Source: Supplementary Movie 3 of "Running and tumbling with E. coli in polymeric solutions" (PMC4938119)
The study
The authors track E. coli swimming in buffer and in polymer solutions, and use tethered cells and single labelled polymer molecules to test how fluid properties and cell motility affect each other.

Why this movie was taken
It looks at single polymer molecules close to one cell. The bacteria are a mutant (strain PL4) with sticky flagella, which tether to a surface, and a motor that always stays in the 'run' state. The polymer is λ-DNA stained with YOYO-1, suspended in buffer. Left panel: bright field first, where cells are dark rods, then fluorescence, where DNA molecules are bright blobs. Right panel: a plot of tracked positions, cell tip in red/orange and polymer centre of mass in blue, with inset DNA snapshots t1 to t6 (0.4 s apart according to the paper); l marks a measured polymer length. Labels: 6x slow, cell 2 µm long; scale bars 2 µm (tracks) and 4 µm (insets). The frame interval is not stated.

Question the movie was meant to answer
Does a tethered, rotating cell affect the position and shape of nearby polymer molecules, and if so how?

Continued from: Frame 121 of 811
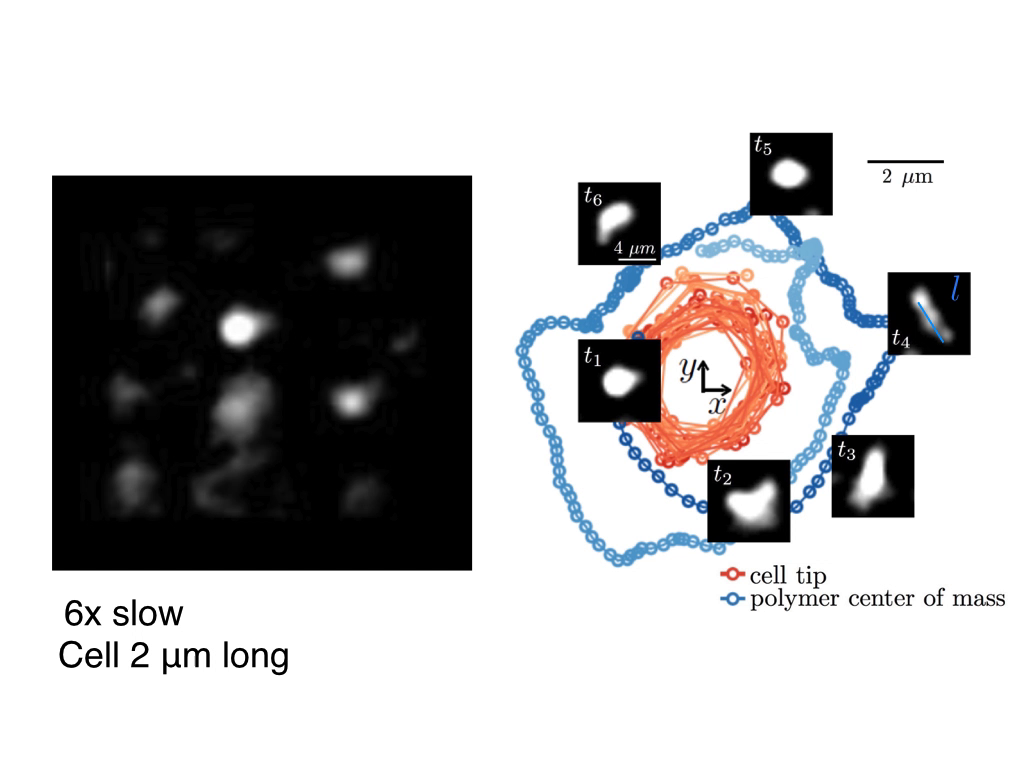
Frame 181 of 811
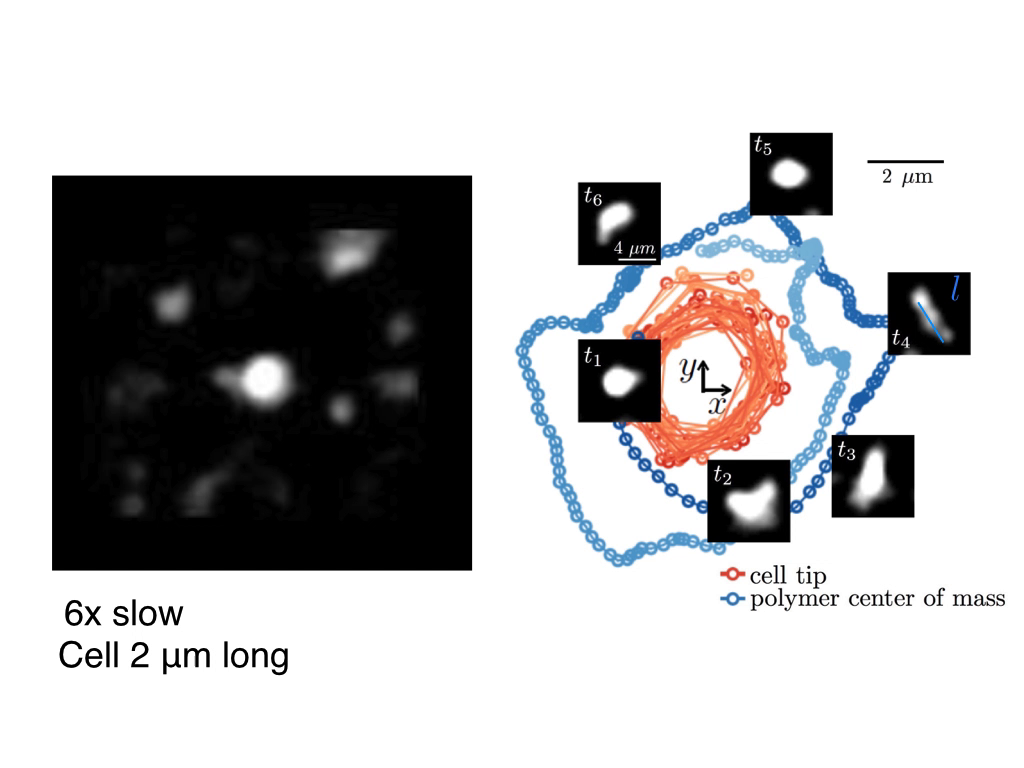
The bright DNA molecule is still being carried counterclockwise, quickly but not at a steady rate. It goes through about 150° at roughly half a rod length from the cell's turning point: it creeps down one side, then makes its largest move, turning across the near side by more than its own width before slowing again. Outlying molecules mostly stay near their places, so the transport is local, as expected of flow driven by the turning cell. The uneven pace could reflect the cell's pulsed stirring, changing distance from it, or thermal motion.

Its old tail disappears and the coil becomes nearly round, supporting relaxation. A tail then appears behind it as it moves away, which could be renewed stretching by shear. However, a faint spot was already there, so a separate molecule could mimic a tail. The diffuse neighbour then disappears into the head, and the lit area nearly doubles at the same moment. Two molecules are therefore probably overlapping by the end, and the larger, brighter blob should not be read as one chain that has swollen or stretched. The cell itself remains unseen.

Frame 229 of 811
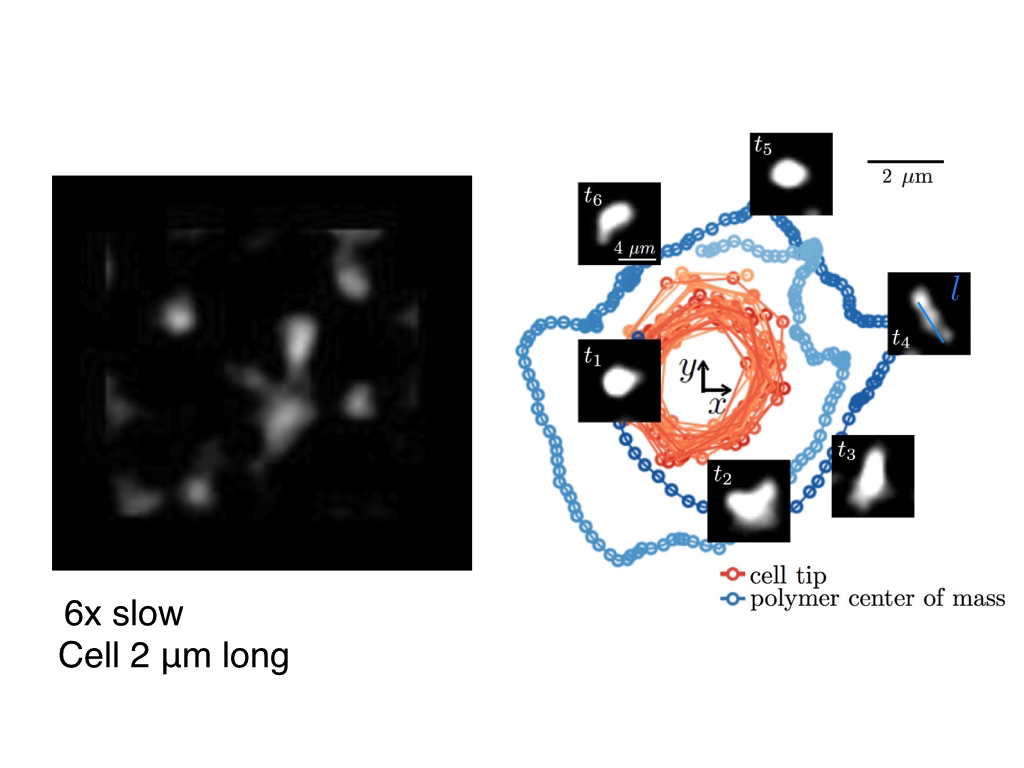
The DNA near the cell continues counterclockwise, and its bright material is drawn out roughly along its path. The compact blob first broadens into two lobes, then lengthens into a wedge and finally a bright leading head with a long, dimmer trail, about three times the blob's original width. Shear from the turning body could do this by moving parts of a chain at different speeds. The lobed and wedge stages are the shapes shown as t2 and t3, so this is the tracked molecule.

The streak then thins and largely separates into a leading head with a short tail and a diffuse rear body. Once separate, the leading head has only about half the lit area that the blob had. Two molecules that had overlapped explain this best, so the t2 and t3 shapes probably contain a second molecule. The full streak is therefore not a safe measure of one chain's stretch, and the round blob at the start was not a single relaxed coil.

A farther molecule also elongates and partly shortens while staying nearly in place, so thermal motion, tilt or focus probably contributes too.

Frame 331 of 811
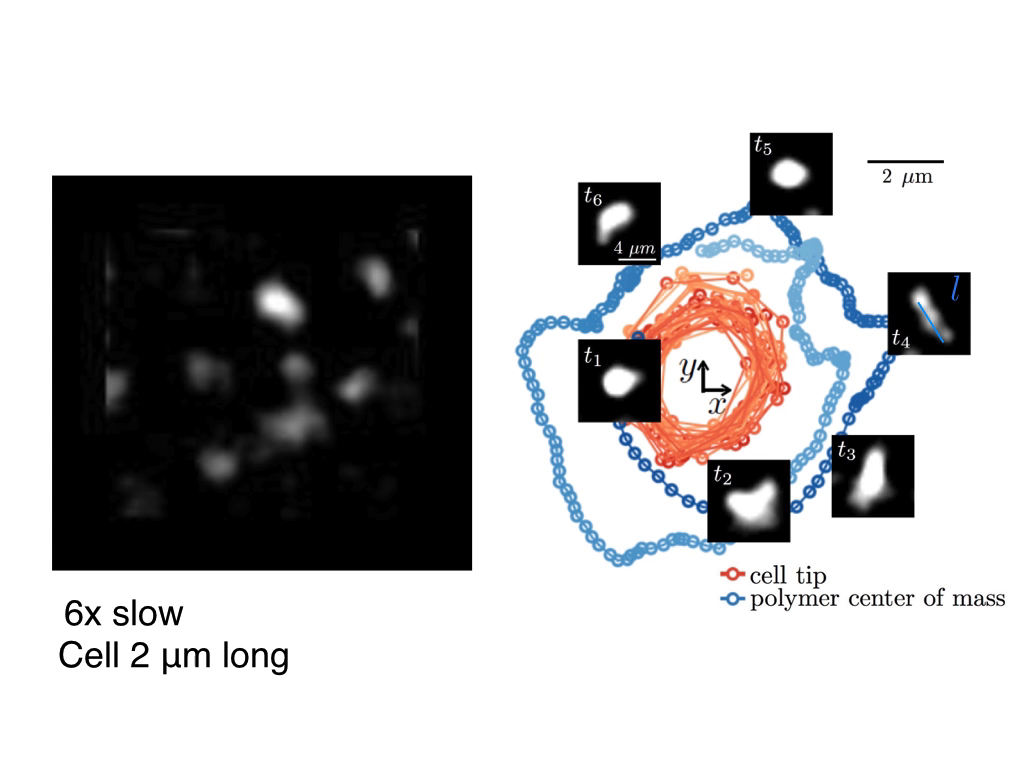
The DNA beside the cell goes through another stretch and recoil while still being carried counterclockwise, which fits shear from the turning body working against the chain's tendency to coil. The leading molecule advances by only about its own length, and it circles more slowly now that it lies about a full rod length from the turning point, roughly a quarter to a third of its rate when half as far out. It first gathers into a bright oval, then thins into connected beads, then draws together again. The beaded stage is inset t4.

This is the clearest single-chain stretch so far. The molecule stands clear of its neighbour, reaches about 1.6 times its compact length with little change in lit area, and lies within about 20° of the circular flow direction through most of the interval. The beads rejoin rather than part, so they are probably dense regions of one chain, though touching molecules or a change in tilt could look alike.

The diffuse rear body stays behind and keeps changing shape, supporting its being a separate molecule.

The circulation may reach a little farther: two outlying molecules, on the opposite side and the near side, also shift counterclockwise. Diffusion could contribute, since the remaining outliers mostly fluctuate. The cell itself is still unseen.

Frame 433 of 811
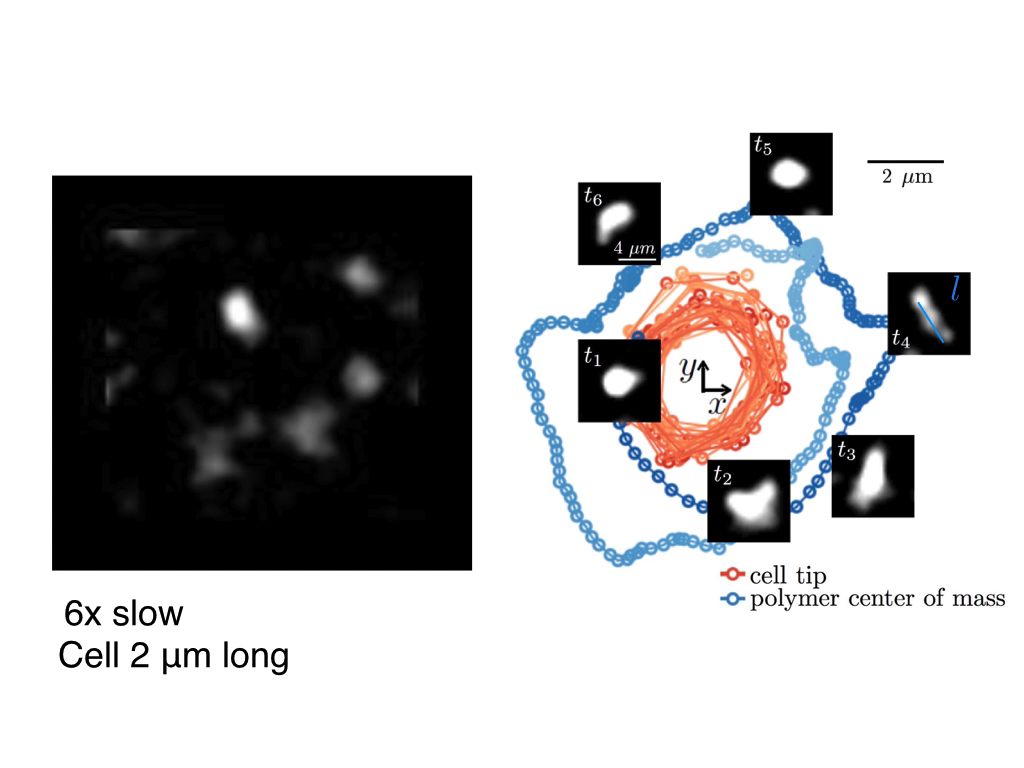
The DNA beside the cell is still carried counterclockwise, by about its own length around the far side, but unevenly. It barely moves at first, then advances steadily and nearly stalls. On top of this travel it makes a small counterclockwise loop about every 20 frames, close to the cell's turning period in bright field. Distant molecules lack a comparable loop, so stage shake is unlikely. The turning body is probably still pushing the chain once per turn, as a tilted stirrer would.

The chain becomes compact early, in the shape of inset t5, lengthens only modestly, and later shows a head with a short trailing end, which is t6. Its long axis turns by far more than its path curves, so simple alignment with the flow is not enough. Tumbling, thermal reshaping or tilt could add to the reorientation.

The rear molecule brightens into a compact spot, then spreads and dims with little displacement, probably through coiling or focus changes. An outlying molecule likewise lengthens faintly and becomes compact again, while a small one fades, probably leaving focus. Most outliers show little sustained travel, which weakens the case for wider circulation. Shape change alone therefore does not prove stretching by the cell.

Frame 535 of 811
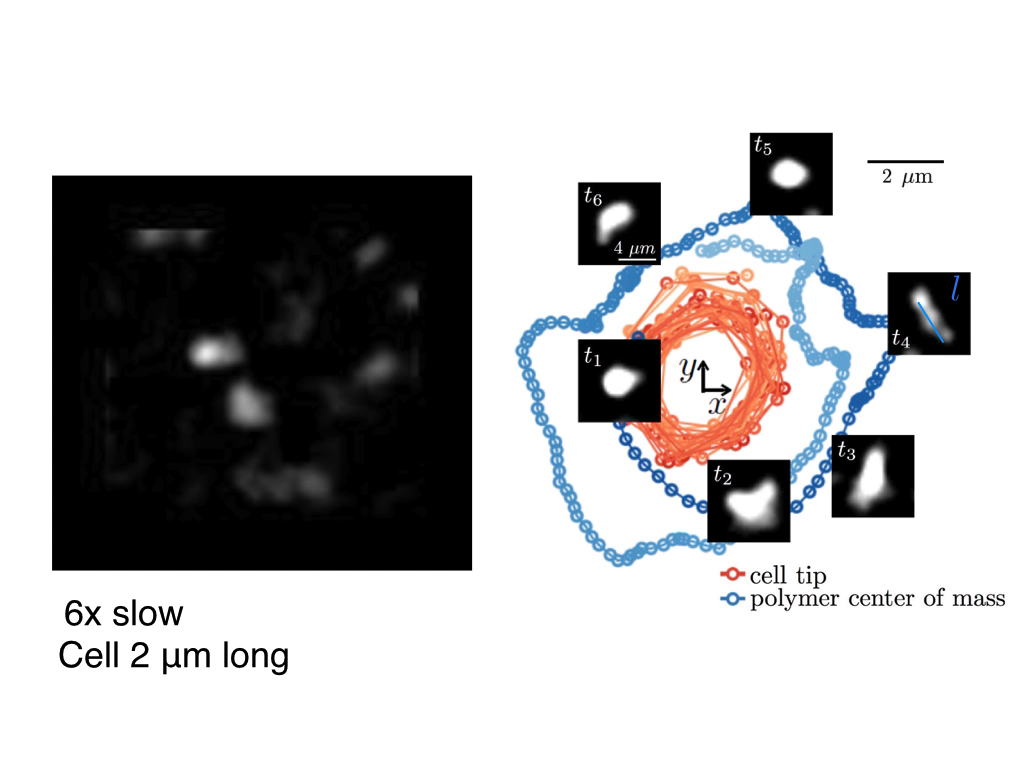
The turning cell's flow probably continues to carry the DNA counterclockwise. The tracked molecule moves about its own length along the far side, then turns down the next side, with its largest step at the end. This bend matches the plotted path after t6.

The chain also deforms repeatedly. It draws out into a curved, beaded strand, shortens, lengthens into two connected dense regions, and finishes as a head with a short, dim tail. That is the expected contest between shear and thermal recoil, although tilt and focus also contribute. Most of the field dims midway, so the loss of brightness there does not measure stretching.

The chain's axis turns roughly 60 to 70° in the flow's sense, but for most of the interval it lies nearly across the circular flow direction, and its final tail points across its latest direction of travel instead of behind it. Alignment with the flow is therefore not a steady state for this chain.

A second molecule sharpens nearby, probably coming into focus, and approaches the first while remaining distinct. The faint outer arc breaks into patches, more likely several defocused molecules than one stretched chain. The cell remains unseen.

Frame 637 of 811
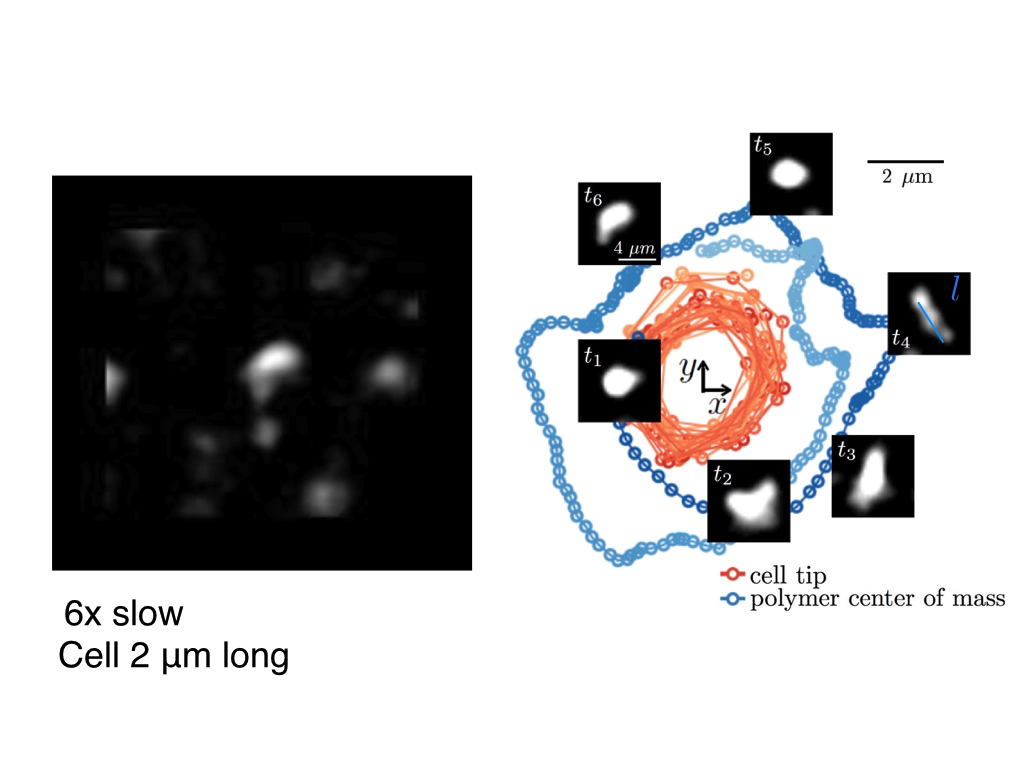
The bright DNA molecule is probably still carried counterclockwise by the turning cell. It travels down one side, rounds the near side and starts up the opposite side, at a fairly even pace. That order matches the next part of the plotted path, though its turn looks tighter than the plotted loop, so thermal motion or changing overlap with its neighbour may also shift its apparent centre.

The second molecule draws out into a beaded strand that seems to join the bright one, making a head with a long tail. The joint then thins, and the far bead stays nearly in place while the head moves on. Passing overlap of two molecules explains this better than one stretched chain, although brief entanglement is possible.

The bright chain finishes as a curved head with a short tail trailing behind its motion, unlike the crosswise tail before, as renewed shear stretching would give.

A near-side patch gathers into a compact spot, then dims, through recoil or focus. The cell remains unseen.

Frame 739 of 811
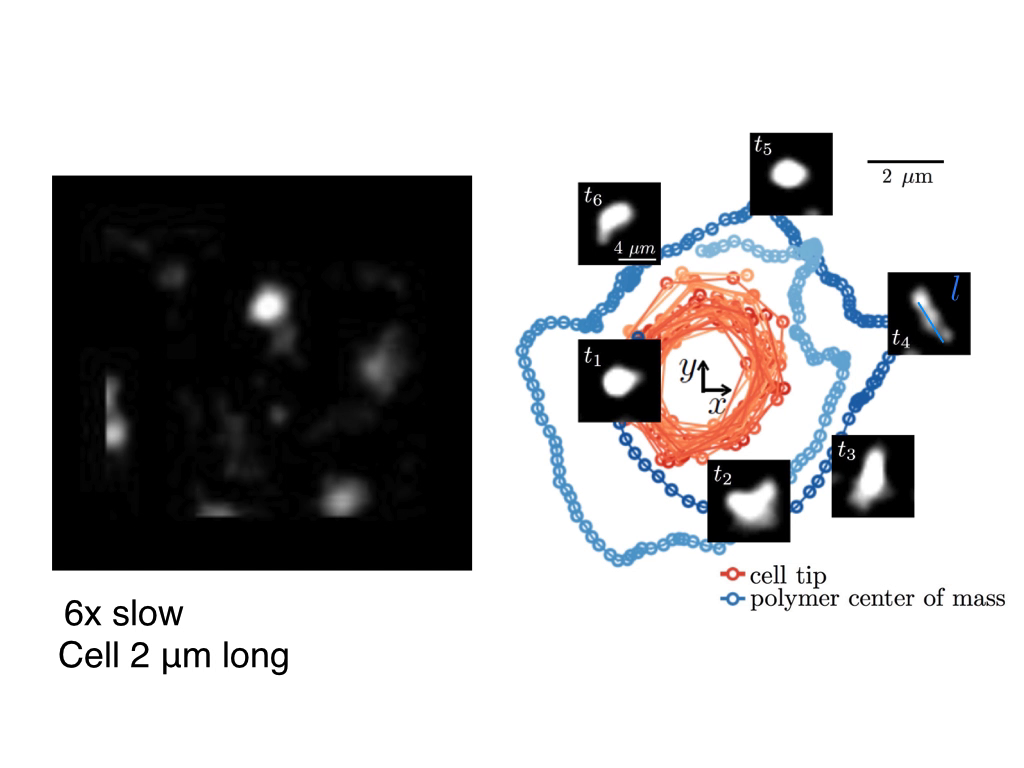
The turning cell probably continues to carry the DNA counterclockwise while the chain stretches and then recoils. The bright molecule rises along one side, then bends across the far side, fitting the last stretch of the plotted path. Its uneven pace has a rhythm: it makes a small counterclockwise loop about every 18 to 19 frames, nearly the cell's turning period, so pulsed stirring is now the best explanation. When the DNA path is laid on the plot, the plotted tip circle falls almost exactly where the central cell turned in bright field, so that cell is very probably the tracked one. The cell tip circles many times while the DNA makes fewer than two loops from t1, as expected if the flow weakens away from the body.

The DNA first forms a head trailed by a thin strand leading to a bead. The nearer tail then draws in, and the head ends round and bright, as recoil would give by concentrating the dye, although focus may contribute. The far bead dims and stays behind, strengthening the case for a separate molecule, so the longest streak overstates one chain's stretch.

One outlying molecule shifts in the flow's sense, but the other bright outliers mainly fluctuate in place, so wider circulation remains uncertain. The cell is still unseen.

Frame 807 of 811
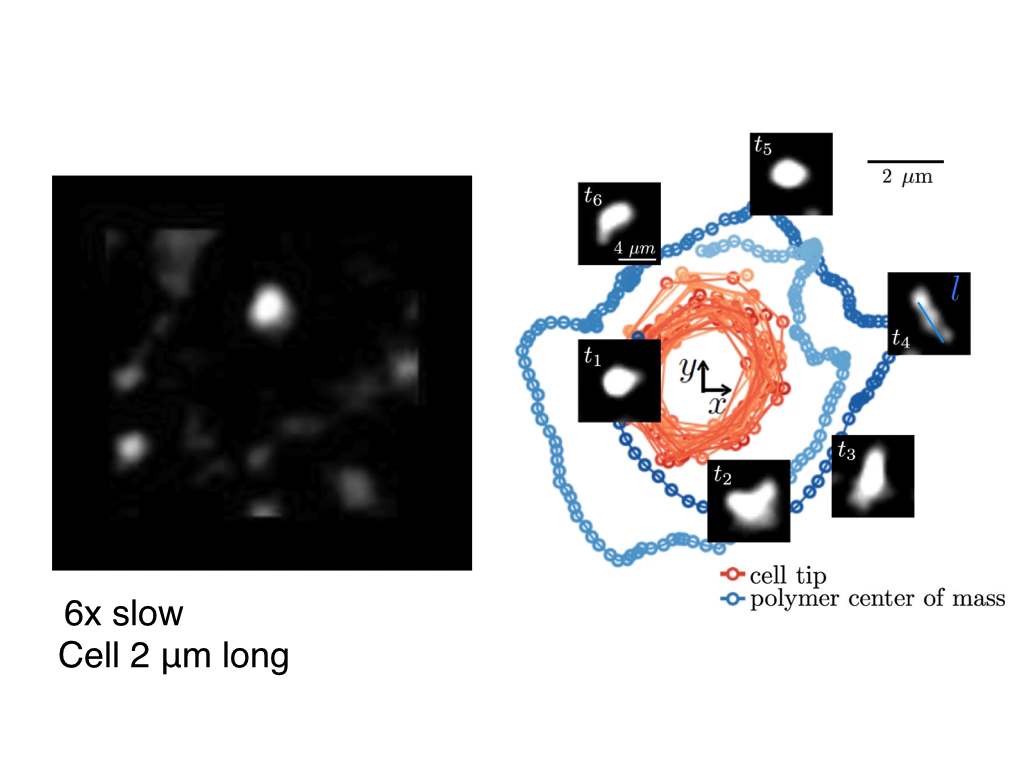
The DNA's progress around the cell has stalled: the bright molecule shifts back and forth near the far side with no net travel, near where the plotted track ends. Its small counterclockwise loop of about 20 frames persists through the stall, so the motor has probably not stopped. The cell's mean flow may be weaker there, perhaps because the molecule sits higher or farther out, or thermal motion may offset it.

Outlying molecules on opposite sides of the field, and along the near side, shift the same way by a third to a whole molecule's width. Circulation would carry opposite sides in opposite directions, so a weak shared drift is likelier here. It could also oppose the bright molecule's orbit and help explain the stall.

A dimmer segment beside the bright head moves toward it, forms a distinct bead, then merges with it, and the molecule ends compact and brighter. A tail recoiling as shear eases would do this, though a second molecule moving into overlap could look alike. Overall, the movie supports transport by the rotating cell more firmly than stretching, since overlap and focus confound shape.

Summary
In PL4, a run-locked motor whose sticky flagellum is held turns the cell body, so one bacterium becomes a tiny stirrer. In bright field (frames 1–91), the central cell turns counterclockwise without visible reversal, once per roughly 19–20 frames, and its profile lengthens once per turn. The edge cell, about one and a half times as long as the stuck neighbour, turns the same way about four times more slowly, while the third stays stuck.

After the switch to fluorescence (by frame 93), YOYO-1 shows DNA molecules but not the cells. One bright molecule circles counterclockwise about the central cell's turning point, making nearly two loops while the cell would turn about 30 times. It circles fastest when closest (frames 93–181), slows farther out, and stalls at the end (739–807). The insets are specific moments of this molecule: t1 at frame 121, t2 at 189, t3 at 205, t4 at 291, t5 at 345 and t6 at 409.

The frame interval is unstated, and these moments are unevenly spaced, so 0.4 s can only be an average. If t1 to t6 spans 2 s, the cell turns about seven times per second. Absolute distances are uncertain: by the plot's scale bars the rods in the left panel would be 4–5 µm long, about twice the stated 2 µm.

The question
The movie answers partly. Position is the strong result: the bright DNA circles in the cell's own sense (frames 93–739), and its path laid on the plot puts the tip circle where the central cell turned. Several stretches (331–433, 535–807) also show a small counterclockwise loop at nearly the cell's turning period, much weaker in distant molecules. This supports transport by flow from the rotating body, although cell and DNA are never seen together. Beyond about two rod lengths, net circulation is not detectable.

Shape is weaker. The t2 and t3 shapes (189–205) come while a second molecule probably overlaps the first, since the lit area nearly doubles and then halves again. The t4 stretch (291) is cleaner: one isolated chain reaches about 1.6 times its compact length, along the flow, and then recoils. However, tilt, focus and thermal motion could contribute, outlying molecules also change shape, and this movie has no non-rotating control.

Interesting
1. The central cell's profile lengthens at the same phase of five successive turns (frames 13–91), so its axis probably leans, and the nearby DNA later loops with nearly the same period. The rhythm is measured; that a leaning, lopsided body causes it is an inference. Beads tracked in three dimensions alongside cell angle would test it.

2. The DNA wanders from less than half a rod length to about one rod length from the turning point (roughly 2 to 5 µm by the plot's bar). Lopsided flow, height changes or diffusion could cause this; I am confident of the wandering, not the cause. Comparing many DNA tracks with similarly sized rigid beads, and with stopped motors, would separate these.

3. The chain lies along the circular flow in one stretch (frames 229–331) but nearly across it in another (433–535), and averaged over frames after 229 it shows almost no preferred alignment. The chain may tumble in shear, with low to moderate confidence because focus and thermal motion also reshape it. Sparser DNA and three-dimensional imaging near rotating and stopped cells would test it.

